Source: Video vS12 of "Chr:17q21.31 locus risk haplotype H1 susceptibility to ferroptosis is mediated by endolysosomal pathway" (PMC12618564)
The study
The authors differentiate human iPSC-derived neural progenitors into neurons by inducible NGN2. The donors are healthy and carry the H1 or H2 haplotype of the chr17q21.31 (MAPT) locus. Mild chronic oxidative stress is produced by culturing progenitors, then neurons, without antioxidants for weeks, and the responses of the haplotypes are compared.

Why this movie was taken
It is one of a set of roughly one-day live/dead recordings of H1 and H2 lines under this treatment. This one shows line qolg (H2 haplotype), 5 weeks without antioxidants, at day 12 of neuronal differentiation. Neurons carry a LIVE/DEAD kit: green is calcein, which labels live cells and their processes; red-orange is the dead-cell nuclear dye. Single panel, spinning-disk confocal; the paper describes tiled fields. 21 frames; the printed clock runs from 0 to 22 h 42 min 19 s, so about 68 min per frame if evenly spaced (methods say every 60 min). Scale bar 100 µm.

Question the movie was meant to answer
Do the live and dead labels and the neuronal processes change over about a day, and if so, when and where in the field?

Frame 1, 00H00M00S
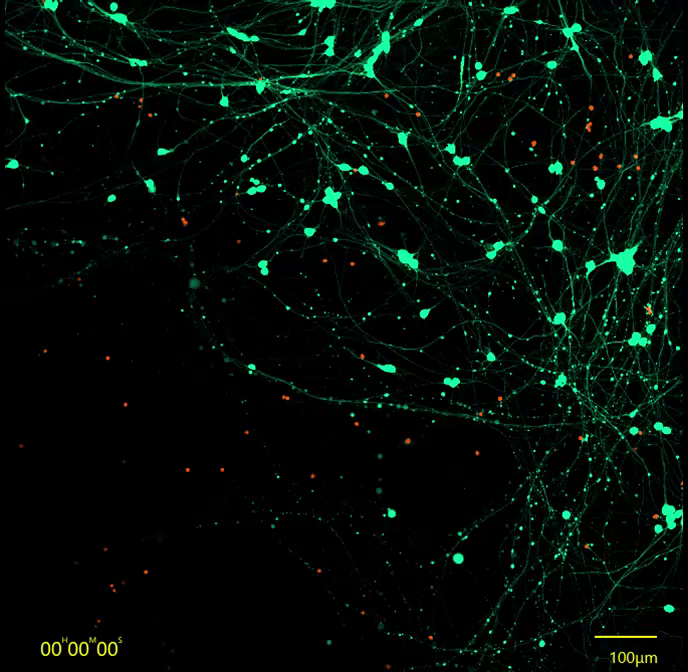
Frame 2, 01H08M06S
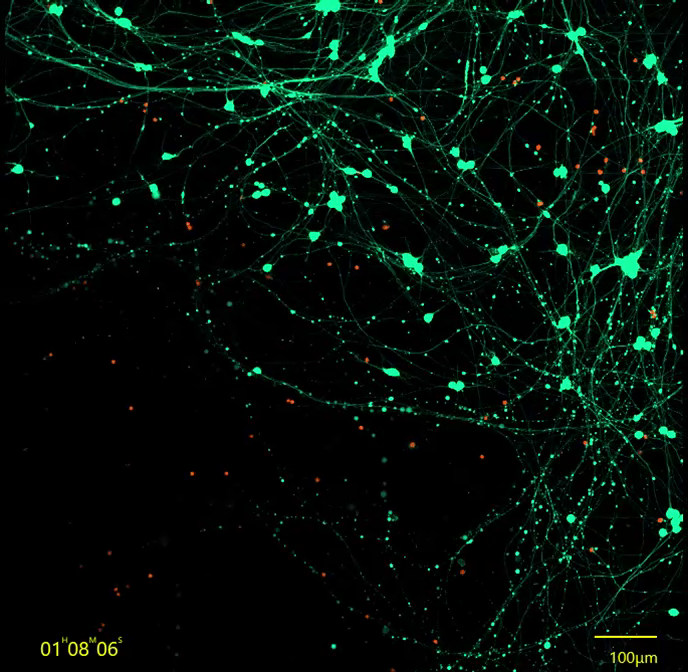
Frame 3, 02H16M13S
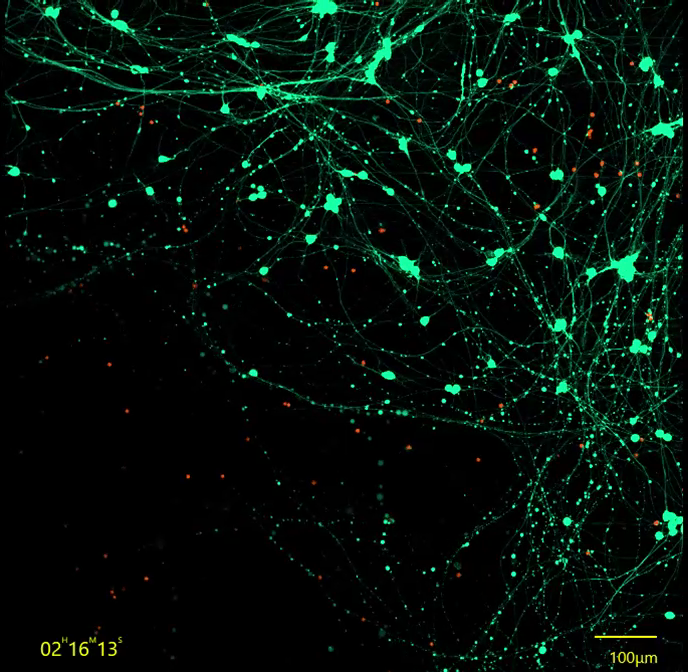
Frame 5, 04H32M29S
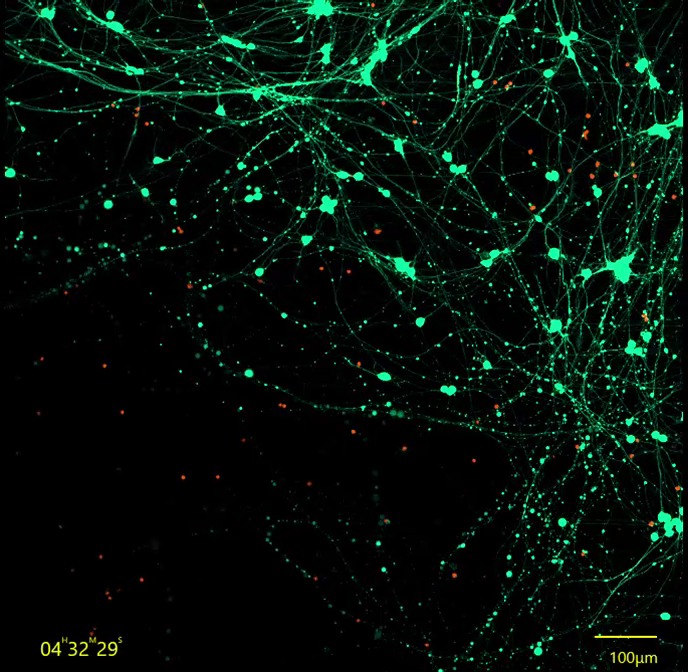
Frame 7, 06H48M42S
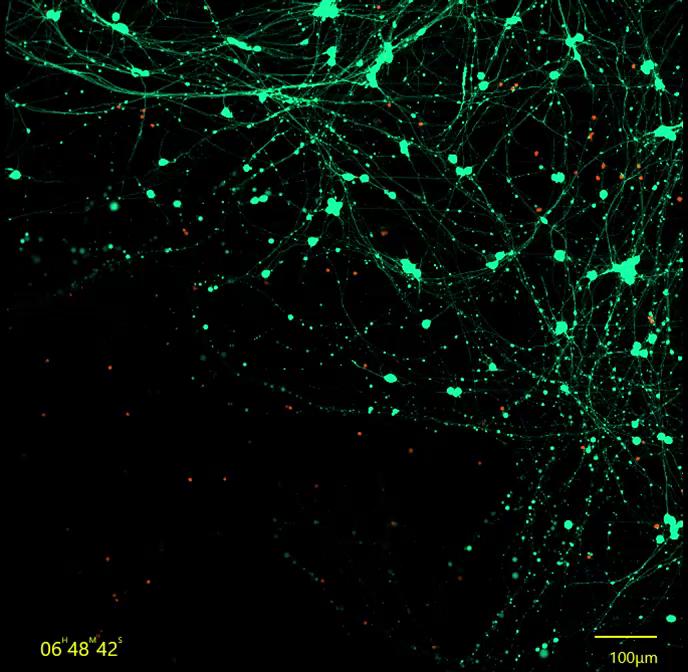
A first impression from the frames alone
The loss is too fast to have been running for days, so something changed near the start of recording. Seen: beading multiplies within the first two intervals, and bright somata fall by roughly half in a day (69 to 33 by one count in my notes). Inference: a network losing half its cells daily could not have looked this populated after 12 days of differentiation and weeks of mild stress. Either imaging, dye or medium change triggered the decline, or the recording happened to catch a collapse point. Sensitisation by the stress is compatible with either.

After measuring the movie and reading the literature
Most cell-body loss comes late, not at start
In this day-long recording 20 of 59 tracked bright cell bodies faded, 17 of them in the second half and mostly nearer an area already bare at the start, while most of the early rise in beads is green dye brightening; whether imaging sped the decline was never tested.

What would settle this, unimaged sister wells or an antioxidant control filmed for a day, is not among the paper's files. The cause of the decline is therefore untested; what can be judged is its timing and place.

The loss is real. Bright cell bodies fall from 59 to 31 by threshold, and 20 of 59 followed sites go dark. Seventeen of those 20 are lost after frame 11, and 57 of 59 are still bright at nine hours. A rate that rises within the movie cannot be run backwards as a steady halving. The reader is right that such a rate had not held for days, but it does not follow that something changed at the start.

Two results pull the other way. Cell bodies are saturated, so early dimming is hidden, and processes fail sooner: green is falling by about six hours and, nearest the bare corner, is below its start by seven. A trigger at time zero with a few hours' delay would also look like this.

The early bead rise is about half dye. Smooth processes brighten by a fifth over three intervals while red nuclei do not. Correcting for that cuts the rise from 28% to 12%. Some beading is genuine, with shafts thinning between swellings.

A quarter of the field is bare at frame 1, with 14 of 54 red nuclei and beaded remnants at its edge, so some degeneration came first, although part of that area may never have held cells. Later loss is ordered from it (rho 0.71), but sparse areas fade first and explain much of this (partial rho 0.25). The one other day-long movie opened, vS13, shows the same order and timing, probably from the same run.

The authors report the wave-like spread. In their plate assay, without time-lapse, one H2 bar, probably qolg, collapses between day 10 and days 12/13 at 3 and 4 weeks, though not at 6. Collapse within days can thus occur without repeated imaging. A separate antioxidant-free model shows tolerance and then loss.

Imaging may still contribute. Light harms neurons in standard media, and imaged zihe loses 26 of 68 cell bodies while its inferred plate bar stays high.

Nor is fading proven death: four new red sites appear in vS12 while red itself fades 40%.

I judge this a late phase of a process the paper already reports, overlaid with dye brightening.

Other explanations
1. Imaging, dye or handling triggered or hastened the decline in antioxidant-starved cells. FOR: blue light in standard media kills cultured neurons within 20 h (rat, strong light; PMC5429800); the bar inferred to be zihe stays above plusAO on days 12/13 unimaged at all three depletion times, yet imaged zihe loses 26 of 68 somata; neurites decline a few hours in, in both movies at the same frames; mild swellings appear by eye late in the vS01 plusAO control. AGAINST: some degeneration predates frame 1; losses are ordered in space; the field may have been chosen because it was dying. Light dose not given. Main cause about 15%; contributor about 30%.
2. Dye leak, bleaching or detachment rather than death. FOR: only 4 new red sites in vS12, red fading about 40%, rounded cells fading slowly in place (a check strips). AGAINST: processes fragment; remaining green is 11% nearest and 48% farthest from the bare area, not uniform bleaching; vS13 gains 20 red sites. Main cause about 15%; it inflates apparent loss.
3. Medium exhaustion: last stated change day 6, filming day 12; the supplement reports nutrient toxicity when the interval exceeds a week. Six days is inside that limit. About 7%.
4. Drift or focus. Drift about 11 px, registered; red did not rise with green. Under 3%.

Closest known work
NEAREST: PMC12618564 (source, opened): same movie, reports beading then wave-like death. Left over as new here: only the count of when losses occur and the gain-corrected bead rise, a check on the measurement rather than new biology.
PMC12477418 (opened, passages): healthy-donor NGN2 and motor neurons without antioxidants extend neurites, then lose them after a delay; ferroptosis inhibitors protect. Same: tolerance then loss. Differs: neurite length every 6 h for 13 days, no hourly live/dead.
PMC11639682 (opened, passages): ferroptotic trigger waves started by blue light in erastin-treated RPE cells, hourly tiles. Same: light can start spread in primed cells. Differs: cell type, deliberate pulse, about 5.5 um/min; I measured no front speed here.
PMC5429800 (opened, passages): blue light in standard media kills neurons; antioxidant-rich photo-inert medium protects. Differs: rat, strong light.
PMC12465337 (opened, passages): NGN2 neurons imaged daily, survival depends on medium and laminin.
PMC11947162, PMC6946540, PMC7642238: search hits only, not opened.

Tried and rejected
Raw bead count as evidence of a trigger: about half is brightness. Neurite brightness variation as a beading measure: falls early with brightening and saturation, so uninformative. Bead detector on the 5 h movies: 11->22 (vS01), 64->78 (vS02), 20->21 (vS03), 8->15 (vS04); it ranks the visibly beaded vS02 highest, but small counts are noisy; note the rise in plusAO vS01 goes against a pure antioxidant effect. New red at lost somata cannot separate death from dye loss in vS12. A search for closer reports of rapid spreading swelling gave none. Not done: zone-specific gain, several thresholds for the gain-corrected count, front speed.

